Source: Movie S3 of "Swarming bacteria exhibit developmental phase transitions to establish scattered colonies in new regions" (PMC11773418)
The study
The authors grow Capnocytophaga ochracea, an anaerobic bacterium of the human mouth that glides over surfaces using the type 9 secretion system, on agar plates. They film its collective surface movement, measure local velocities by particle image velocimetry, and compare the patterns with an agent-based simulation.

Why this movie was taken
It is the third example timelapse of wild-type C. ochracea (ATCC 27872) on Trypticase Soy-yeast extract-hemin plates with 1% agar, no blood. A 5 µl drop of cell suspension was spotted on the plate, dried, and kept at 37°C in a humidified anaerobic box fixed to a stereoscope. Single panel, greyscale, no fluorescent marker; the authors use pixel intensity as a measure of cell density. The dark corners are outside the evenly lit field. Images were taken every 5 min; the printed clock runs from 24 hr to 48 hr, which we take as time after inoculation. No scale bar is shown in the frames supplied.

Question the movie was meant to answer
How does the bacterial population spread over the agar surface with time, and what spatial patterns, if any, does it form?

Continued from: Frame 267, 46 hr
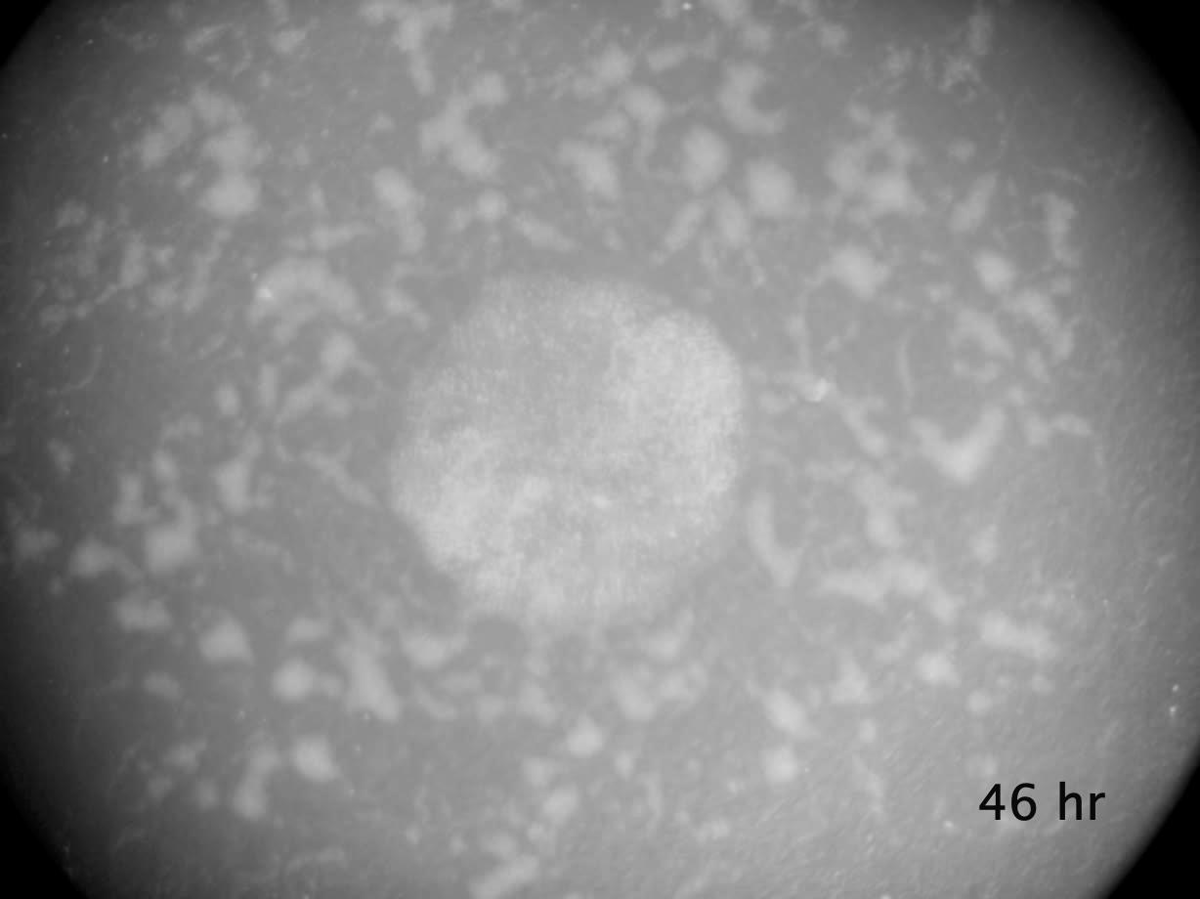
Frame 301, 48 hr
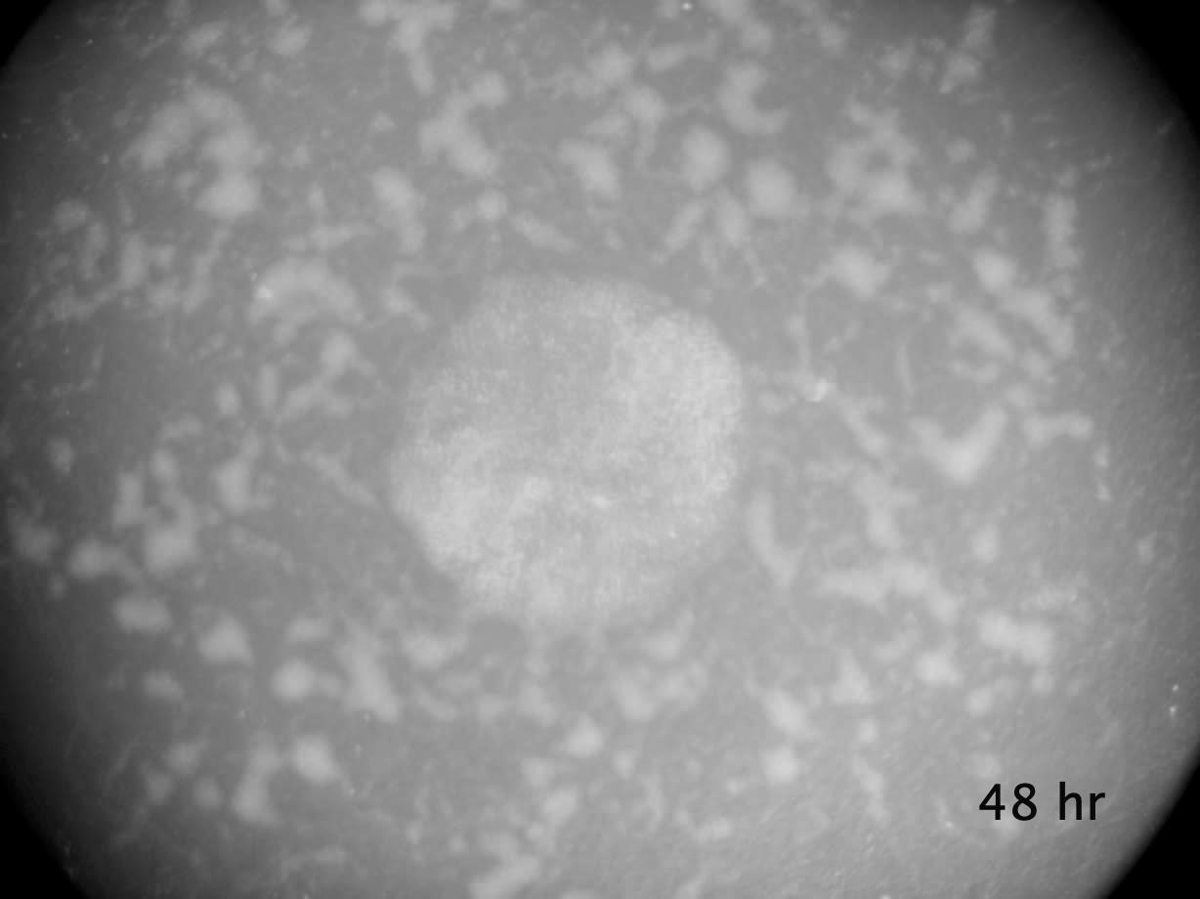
The population ends the movie with most visible cells locked into separate dense aggregates, while gliding still reshapes groups toward the edge of the field. Around the main patch, the V, the curved bars and the rounded clumps keep their shape and spacing, which supports an arrested pattern rather than continued merging.

Farther out, cells condense quickly: the tangled streaks that had just appeared at 46 hr gather into a short, thick bar, and a hooked streak straightens and thickens. On the opposite side, neighbouring clumps join into a continuous arch, another case of a curved form built from aggregates. The thin ring is gone, leaving short streaks and spots, and a faint band that had been sweeping outward slows and breaks into a row of beads. Some of the small spots at the edge are therefore collapsed bands, and need not be new clusters growing from sparse cells. Probably, rods align once they touch, sweep outward together, then jam as they pack; growth fills in the gaps.

The main patch shows no measurable widening. Over this day, the population spread as thin curved bands and streams that moved, condensed and settled progressively outward, without a continuous swarm front.

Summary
*Capnocytophaga ochracea* rods probably glide with type 9 adhesins that grip the wet agar, multiplying and aligning where they touch. At 24 hr the population is a compact patch, probably the dried drop, with only faint streaks outside it. The patch thickens until about 28 hr and widens by roughly 10% by 36 hr, then stops measurably widening. From the start, some of the outlying streaks are thin curved bands that sweep outward, at first by about 5% of the patch diameter per hour, several times faster than the patch margin. By 30 hr, cells nearer the patch form curved streams and spots. From 30 to 36 hr, these condense into dense aggregates, while outer groups still bend, open and straighten. By 39 hr a spindle has become a V, and by 42 hr inner clumps mostly hold position while others link into a ring. From 39 to 44 hr a thin ring widens at the field edge, then breaks up. By 48 hr settled aggregates fill most of the visible agar, and active reshaping is confined to groups farther out. Probably, crowding aligns gliding cells and then jams them while growth thickens the clumps; nutrient depletion or drying could also contribute to the arrest. Individual cells and their gliding direction are not resolved.

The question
The movie answers this largely. The population does not advance as a continuous front: its patch edge almost stalls, and thin curved bands and loops travel outward over the agar instead (24–44 hr). Behind them, streams gather into spots, bars, arcs and occasional rings (36 and 42 hr) that persist as a scattered field of dense aggregates (48 hr). Motion, condensation and settling move progressively outward. How cells first reached the outlying agar is not shown, because streaks are already there at 24 hr. The outward motion afterwards makes earlier gliding from the patch likely, and in another wild-type example streams close to the patch also move outward; carriage in the drop's liquid is not excluded. Without a mutant that cannot glide, growth and motility cannot be fully separated, and circular flow inside the rings is not visible.

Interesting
1. Thin bands sweep outward ahead of the nearly static patch, and condensation follows later farther out (24–48 hr). Bands may seed the agar and clumps form once density passes a threshold. I am confident of the motion and the sequence, less so of the cause. Varying the inoculum density and tracking sparse fluorescent cells from time zero would test it.

2. Thin loops widen before they break (37–44 hr). In *C. gingivalis*, swarms move in circles and new circles spread from old ones (PMC10434198), and the authors' simulation also produces a spreading ring. I am sure of the widening and unsure whether cells rotate. High-magnification imaging of a loop would show this.

3. Inner clumps stop merging although close together (42–48 hr). Jamming, matrix, drying or starvation could each arrest them. I am fairly sure of the arrest and unsure of the mechanism. Rewetting or feeding settled regions, or imaging single labelled cells inside clumps, would distinguish these.

4. A cell-poor gap persists around much of the main patch, although strands touch its margin in places. Cells there may have been drawn into aggregates, or the patch may deplete nutrients or release an inhibitor. I am moderately sure of the gap, though thin films may escape detection. Sampling the gap for cells, and spotting fresh cells there, would test this.

